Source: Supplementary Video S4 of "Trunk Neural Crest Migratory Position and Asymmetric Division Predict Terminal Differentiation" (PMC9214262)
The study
Trunk neural crest cells migrate ventrally between somite and neural tube in single-file chains, with one leader cell at the front and followers behind. The authors track single cells in living, anaesthetised zebrafish embryos to relate position in the chain to division and later fate.

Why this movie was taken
To follow one leader and one follower through division. Both panels show Sox10:mG embryos with no experimental treatment: neural crest membranes green (EGFP), nuclei magenta (histone-mCherry). A (top): leader, L, and its distal and proximal daughters, LD and LP; caption stage 22-25 hpf. B (bottom): follower, F, and its daughters, Fa and Fb; 20-23 hpf. Yellow arrowheads mark divisions. Confocal; the methods give 5 min intervals for division movies. Printed clocks start at 0 min and reach 260 min (A) and 230 min (B), longer than the caption stages imply. No scale bar is visible in the frames seen; the paper's figures have dorsal at the top, but the caption does not state orientation.

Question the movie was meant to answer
How do the shape of a leader and of a follower behave around division, and how do the two daughters compare in each case?

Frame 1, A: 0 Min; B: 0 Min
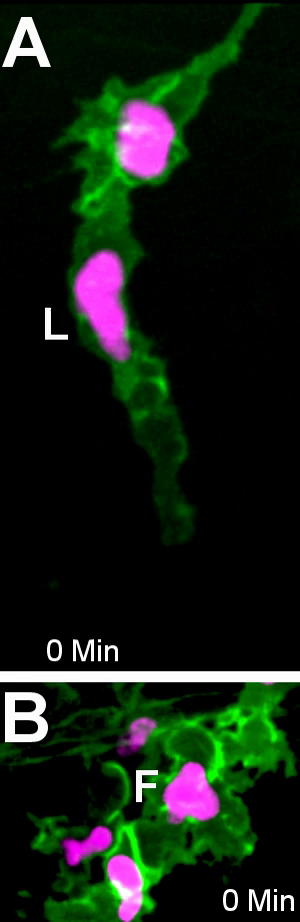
Trunk neural crest cells leave the dorsal neural tube and crawl ventrally between it and the somite in single file, the leader steering and followers keeping contact behind it. Actin-driven protrusion at the front and contractility at the rear normally give such cells their polarity. Mitosis challenges that arrangement, because most animal cells round up and loosen their adhesions to divide, then must respread. Sox10-driven membrane EGFP shows each crest cell's outline and histone-mCherry its chromatin, while the somite and neural tube they squeeze between stay largely unseen. The movie will test how leader and follower shapes change through division, and whether each pair of daughters ends up alike.

Both labelled cells are probably still in interphase, since neither shows a metaphase plate or separating chromatids. The leader is strongly polarised: its nucleus is stretched along the chain axis, and a long process reaches, presumably ventrally, into tissue that holds no other labelled crest cell. Rounded membrane outlines within that process could be vesicles or folds. The cell behind it has a rounder nucleus, short side protrusions and a long trailing process. The follower F sits among crowded neighbours, so its borders are hard to assign; its lobed nucleus may reflect squeezing, or overlap with another nucleus.

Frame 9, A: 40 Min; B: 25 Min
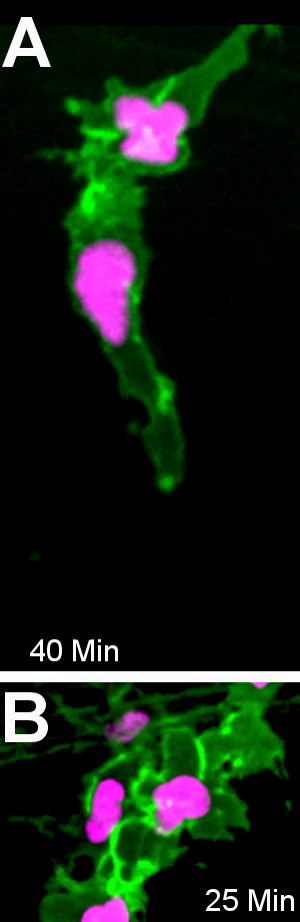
Neither labelled cell has entered visible mitosis; both are still remodelling in interphase. The leader first pushes its nucleus deeper into the front process, drawing it into a long tail by 20 min. By 40 min the nucleus has recoiled into a shorter, broader teardrop, while the process tip has pulled back toward the cell body and the rounded membrane outlines have gone. Actomyosin tension with weakened adhesion at the tip could do this. It may be early preparation for division, but ordinary extend-and-retract probing would look the same, and the cell remains elongated.

The cell behind the leader keeps its side protrusions, but its nucleus folds from oval to deeply lobed, probably under cytoskeletal force or confinement.

F's nucleus broadens and shifts its lobes without splitting. Next to it, a neighbour's waisted nucleus smooths into a single rod as it approaches F, which suggests squeezing through a tight gap rather than anaphase.

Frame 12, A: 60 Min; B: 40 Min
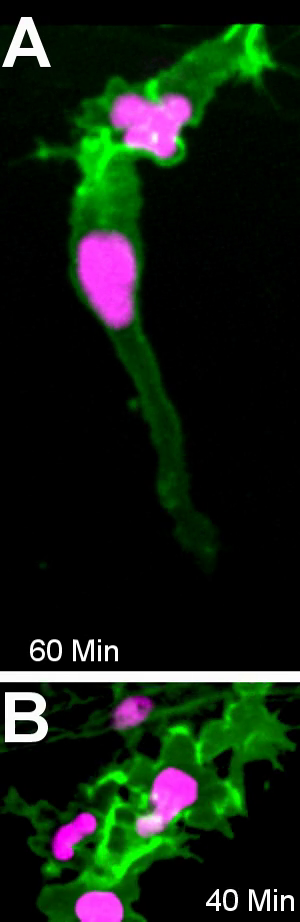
The leader pushes its front out again rather than rounding for division. By 60 min its process is longer, thinner and smoother, with its tip well past its 40 min position, while its nucleus keeps almost the same size and breadth and sits slightly farther back. The earlier retraction therefore looks more like ordinary probing than early mitotic preparation. Renewed actin-driven extension could build the process while the nucleus stays out of the narrow part. With 20 min between these A views, any brief retraction would be missed. The cell behind keeps its lobed nucleus and a long side protrusion, and its trailing process becomes broader, with spiky extensions at its far end.

F also shows no chromatid separation. Its nucleus goes from lobed to teardrop-shaped, drawn into a narrow end beside bright membrane; squeezing between neighbours is likely, although the paler tip could be overlap with another cell. The neighbouring nucleus moves away from F and becomes thin and waisted again, so its shape change is reversible, favouring deformation over division. Gaps open between nearby cells as they rearrange their contacts.

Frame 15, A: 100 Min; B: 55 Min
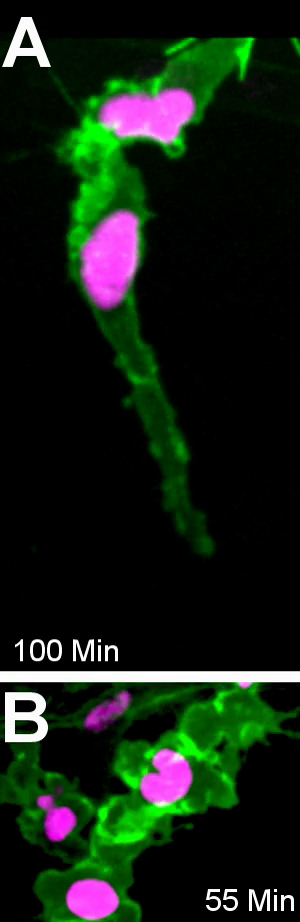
The leader is still in interphase and keeps its polarity, but its front has stopped gaining ground. Its process draws back slightly by 80 min and then holds, while small knobs appear along its once smooth sides. These could be short protrusions or membrane slackened by retraction; the cell body has not rounded. The nucleus becomes a tilted oval, and membrane at the leader's rear grows more folded where it meets the next cell. That cell's lobed nucleus opens into a broad bar, so its folding is also reversible.

F's nucleus stretches into a dumbbell at 45 min, then takes its narrow end back by 50 min. This favours one squeezed nucleus over overlap with another cell. By 55 min a deep notch makes it C-shaped, probably through cytoskeletal indentation, since no chromatids separate. The neighbouring nucleus compacts beside small chromatin pieces, which could be a thinly connected lobe, fragmentation or debris; simple reversible squeezing is now less certain there.

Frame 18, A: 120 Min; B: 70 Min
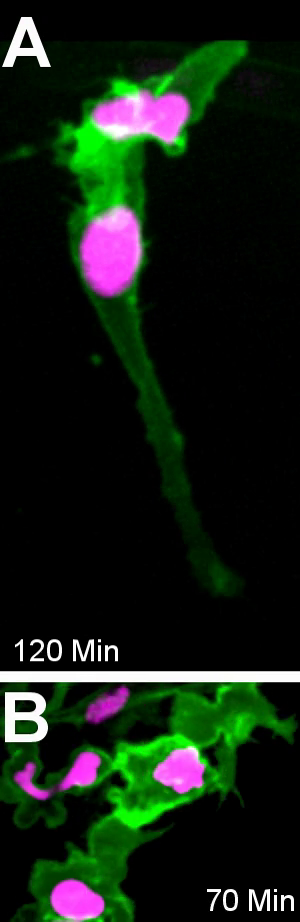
F is probably entering mitosis. Its nuclear notch fills in by 60 min, the nucleus is nearly round at 65 min, and then its smooth border turns knobbly and angular. Condensing chromosomes and nuclear-envelope breakdown would do this, though with the histone signal saturated, renewed squeezing cannot be excluded; no metaphase plate or separated chromatids are visible. F has not rounded: its separate-looking lobes now read as one broad, angular body with bright edges.

The neighbour's nucleus branches at 60 min, then fills an arm directed at F, leaving two lobes on a thin, curved chromatin link by 65 min. This favours one highly deformable nucleus moving through a constriction over fragmentation, although a chromatin bridge remains possible.

The leader remains in interphase and resumes advancing. Its process has smoothed and its broadened tip lies beyond the 100 min position, so the knobs were transient. Its nucleus becomes a fuller oval, while folded membrane at its rear compacts against the next cell.

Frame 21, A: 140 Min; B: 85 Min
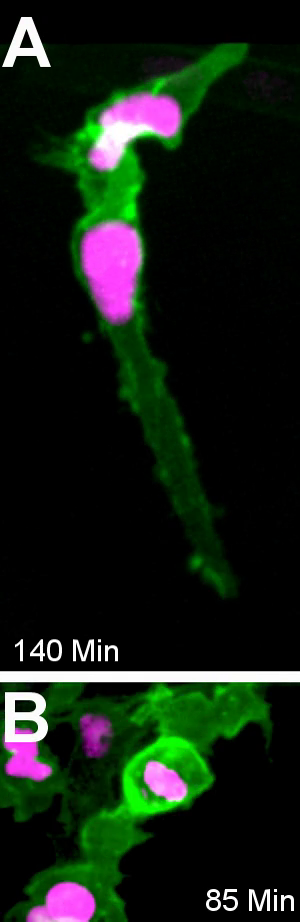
F is now clearly in mitosis and rounds as it divides. By 75 min its angular body is smoothing, with ragged membrane left only on the side facing the next cell; by 80-85 min it is a compact, bright-edged, nearly round cell. Rising cortical tension and loosened adhesion usually drive this, and F still appears to touch that neighbour. Its knobbly chromatin gathers into a short, thick bar, with a small piece lying apart at 85 min, probably a chromosome not yet aligned. This fits prometaphase approaching metaphase; no chromatids have separated.

The neighbour's lobe near F rounds up on its thin link, then by 80 min is gone, leaving one lumpy nucleus farther away. Withdrawal back through the constriction fits best, weakening the chromatin-bridge idea.

The leader remains elongated in interphase. Its nucleus tapers forward into the process, which widens and regrows side knobs while its tip holds position. The nucleus behind it bends into an arch toward the leader.

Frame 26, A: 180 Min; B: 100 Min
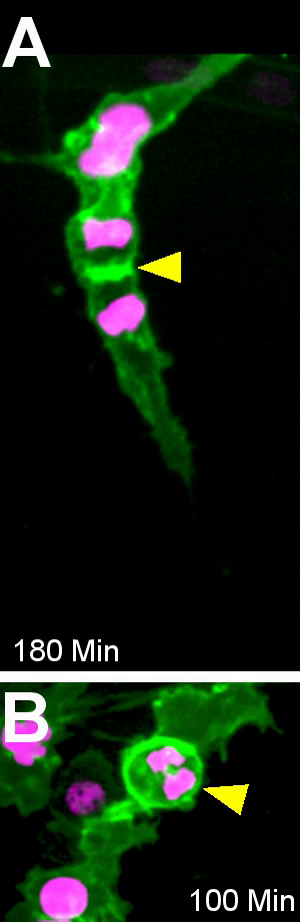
Both cells now divide, but in very different shapes. By 160 min the leader's nucleus shortens and fills out, while its process thins and its tip draws back, leaving a fine thread ahead, presumably as its front adhesions let go before mitosis. By 180 min two chromatin masses of nearly equal area lie apart along the chain axis, with a bright membrane band between them, probably the new daughter boundary of cytokinesis. The leader stays elongated: its front is shorter still, trailing the thread, probably a retraction fibre, but the distal daughter inherits the remaining process while the proximal one stays against the next cell. Metaphase fell within a 20 min step, so brief rounding of the cell body could have been missed.

F stays round. Its chromatin plate turns between 85 and 95 min, suggesting spindle rotation, then splits by 100 min into two nearby masses, in anaphase without a visible furrow. They separate across the line joining F's two neighbours, whereas the leader divides along its chain.

A weakly labelled cell with mottled chromatin, probably the one whose nucleus earlier lay among the dorsal fibres, moves ventrally past dividing F.

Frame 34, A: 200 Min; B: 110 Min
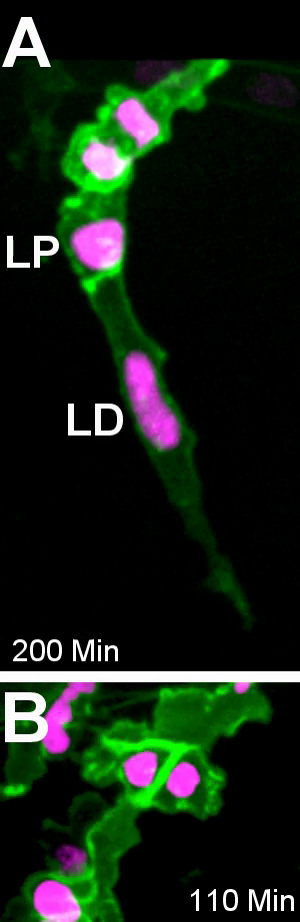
The leader's division has produced two daughters that already differ. By 200 min the membrane band at the division site has become a narrow, tilted boundary, supporting its reading as the new daughter interface. LD, which inherited the front process, is long; its nucleus has moved forward and stretched along the chain. Its process now covers the place where the retraction fibre ended and reaches beyond it, so it may have regrown along that path. LP is much shorter, with a compact nucleus, and stays in the chain. LD covers roughly 2.5 times LP's projected area although the chromatin split evenly, so the division looks unequal in cell size; volume is not measured.

F's daughters look alike: by 105 min a bright double-membrane boundary separates Fa and Fb, and by 110 min both have similar round nuclei and ruffled outer edges, so respreading starts within about 10 min of anaphase.

The cell behind the leader has very probably divided too, along the chain: two equally bright, plate-like masses face each other where its lobed nucleus was, in a body with rounded, knobbly edges and no side protrusion.

The weakly labelled cell has moved down beside the next ventral cell, its nucleus smaller in outline.

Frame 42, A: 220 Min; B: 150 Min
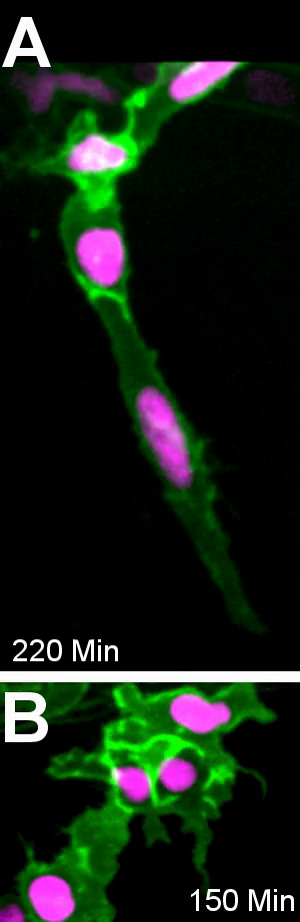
Both pairs of daughters are respreading, but only the leader's pair is doing so along the chain. LD keeps the leader's polarity: its nucleus moves farther forward and tapers to a spindle, while its process broadens, regains side spikes and advances slightly at the tip. LP remains shorter, but its nucleus becomes oval and its body lengthens behind the curved daughter boundary. LP thus seems to take up a follower-like position; its later fate is not shown. Behind LP, two bright nuclei now lie well apart and the rounded outline has gone, as expected if that cell's daughters are respreading.

F's daughters stay paired and similar in nuclear size. Their nuclei are transiently drawn out or notched, then round again by 145 min, probably under forces from respreading. Their shared boundary bends as ruffles give way to branched and thread-like protrusions into nearby gaps, with no single dominant front.

The weakly labelled nucleus ends up, by 115 min, inside a round, membrane-lined hollow against the next ventral cell, whose nucleus bends into a crescent around it. It fades, and by 130 min the hollow is gone and the crescent has rounded out. The crest cell may have engulfed a dying cell, or the visitor may have passed out of focus.

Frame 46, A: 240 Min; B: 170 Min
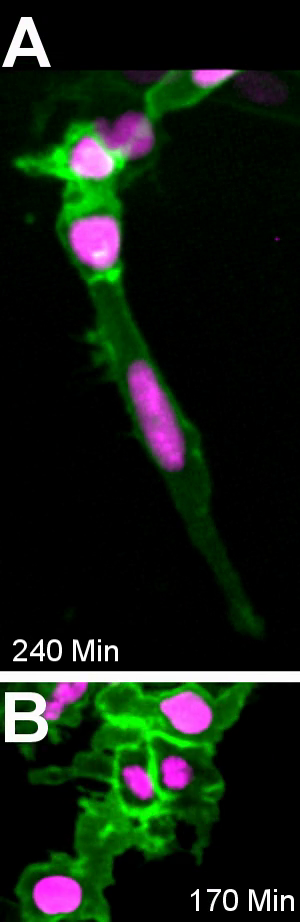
LD keeps the leader's polarity without gaining much ground: its tip holds while its nucleus lengthens and shifts back. LP and the daughter boundary shift back by almost the same amount, so the spacing between the daughters hardly changes, and it is LD's front portion that stretches; tension along the chain could do this. LD's front sides smooth and short spikes now cluster behind the nucleus, so side protrusion has relocated. LP shortens again, its rounder nucleus close to the daughter boundary, which condenses from a curve into a small bright patch. That reverses LP's earlier lengthening, but the size difference persists. A lobed nucleus now lies beside the one behind LP, much dimmer than either of the bright pair, so it probably belongs to another cell and does not count against the division there.

Fa and Fb remain paired and alike, their shared boundary straightening as outer threads retract and broader ruffles persist. Membrane thickens against the adjoining cell by 165 min, then thins, perhaps as overlapping ruffles separate. Both nuclei stay smooth until 165 min, then look about a quarter smaller and lumpier at 170 min. Neighbouring nuclei also shrink by about a tenth, so focus or signal level explains part of it; chromatin compaction or compression could add the rest. Mitosis so soon would be surprising.

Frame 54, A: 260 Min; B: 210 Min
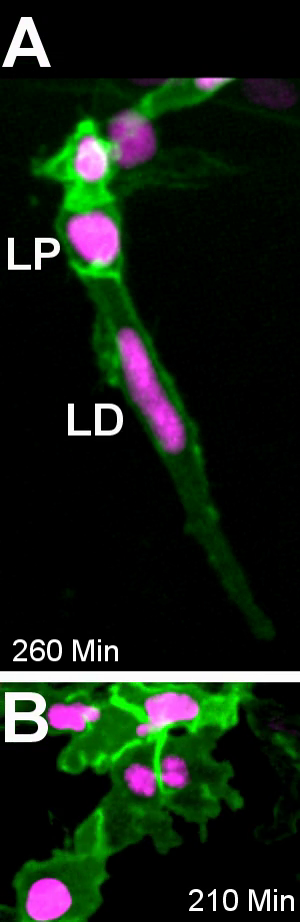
Fa and Fb flatten and spread as a matched pair. The bright, thick edge around Fa opens from 175 min, and its contact with the next cell, probably the bright line still visible there, shifts away from its nucleus. Broad, scalloped lamellae replace much of the ruffled margin, consistent with Rac-driven actin growth and new adhesion, and still no single front dominates. Both nuclei stay small and lie close to the shared boundary. Their lumpiness lasts to 210 min, with a cleft in one, yet neither forms a metaphase plate, so renewed mitosis is unlikely. Envelope folding or chromatin reorganisation is possible, but their histone signal also falls well below saturation while the neighbours' stays saturated, so ordinary chromatin texture may simply have become visible.

LD stays polarised without advancing much: its front process thins, while its narrower nucleus slips back toward LP, whose position barely changes. LP remains short, and their boundary opens from a patch into a band, so the contact persists. The dim nucleus behind LP rounds up, and faint processes now extend near it, supporting a separate cell.

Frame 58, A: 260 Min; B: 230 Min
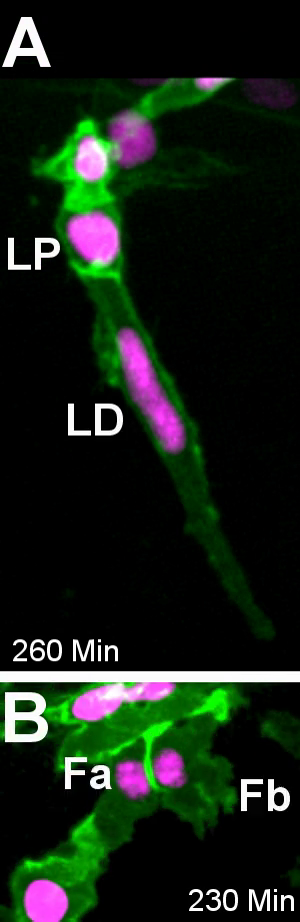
Fa and Fb hold their spread, matched state and keep their contact. From 210 to 230 min their nuclei enlarge together by about 30 per cent, staying similar in size on either side of a shared boundary that only bends, while Fb's nuclear cleft fills in by 220 min. Both nuclei remain grainy without chromosome alignment, so the earlier small, lumpy state is reversible and not renewed mitosis; the graininess may partly be normal chromatin texture seen because their histone signal is no longer saturated. Their contacts now differ: Fb keeps a broad, scalloped free margin, whereas Fa extends as a band toward the next cell, where bright membrane suggests overlap.

A neighbour's nucleus squeezes past the pair. At 210 min a small lobe leads the bulk; by 215 min the bulk is through and a small lobe trails, before it overlaps another nucleus. Cytoskeletal force through a narrow cell region probably drives this, and the small gap beside Fb shrinks afterward.

Panel A is held at 260 min, so it adds nothing about LD and LP. Together, the examples show an elongated leader dividing into unequal-looking daughters and a rounded follower into similar ones; later fates are not shown.

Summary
Trunk neural crest chains pair a polarised leader, probably driven by actin-rich protrusion, with followers that keep contact behind it. Sox10-driven membrane EGFP and histone-mCherry show both types dividing within a chain. The leader extended, retracted and re-extended its front process for about 140 min while its nucleus deformed reversibly, then drew its tip back by 160 min. By 180 min its chromatin had separated along the chain into near-equal masses, with a membrane band between them and the front process shortened but still present. LD inherited that process, and by 200-220 min it had advanced beyond the earlier tip; LP stayed short, next to the following cell. To 260 min LD held its front while its nucleus slipped backward. The cell behind LP very probably divided too, by 200 min.

F's nucleus was lobed and notched until about 60 min. F became angular by 70 min, rounded by 80-85 min, entered anaphase by 100 min and formed a daughter boundary by 105 min. Fa and Fb ruffled, then spread as a matched, touching pair to 230 min, without a dominant front.

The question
The leader stays elongated through division and yields unequal-looking daughters: a long, polarised LD and a short LP, LD covering roughly 2.5 to 3.5 times LP's projected area (A, 160-260 min, especially 180 and 220). The follower rounds up and yields daughters of similar size and nuclear shape (B, 80-110 min, then 150-230), although their outer contacts later differ. In other work on this tissue, migrating leaders are almost twice the size of followers (PMC9129880), so an unequal division would let LD keep a leader's size.

The movie answers the question clearly for these two cells, but only partly for leaders and followers in general. It follows one labelled example of each, and size is judged from projected area rather than volume. Panel A advances only in 20 min steps, so the leader's metaphase is not shown and brief rounding of its cell body remains possible.

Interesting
1. The two cells divide along different axes. The leader's chromatin separates along the chain; F's plate turns at 85-95 min, then splits across the line joining its neighbours. The cell behind LP, a follower by position, also seems to divide along its chain, so local shape or contacts may orient the spindle more than leader or follower identity. The turn is fairly sure, its cause a guess. Test: image spindles in 3D across many divisions, then alter N-cadherin contacts or LGN.

2. The leader leaves a thin thread ahead of its shortened front at 180 min, and by 200 min LD's process covers the thread's end and reaches beyond it. A retraction fibre could preserve the path for regrowth. I have moderate confidence, because retracing was not seen directly. Test: image faster, then sever the thread by laser and track LD's direction.

3. Nuclei beside F become waisted or two-lobed, then recover, and one passes the daughters at 210-215 min. Deformable nuclei could help crest cells pass narrow gaps; in zebrafish neural crest, tissue confinement scales with nuclear deformation (PMC13661264). Deformation is likely, confinement here less certain. Test: label the nuclear envelope and surrounding tissue, then raise lamin A/C and measure passage.

4. A weakly labelled cell moves ventrally past F at 80-110 min, then its shrinking nucleus sits in a round, membrane-lined hollow against the next cell at 115-125 min and is gone by 130 min. A crest cell may have engulfed it; passing out of focus would look similar. Low confidence. Test: add a death reporter and an acidification reporter.

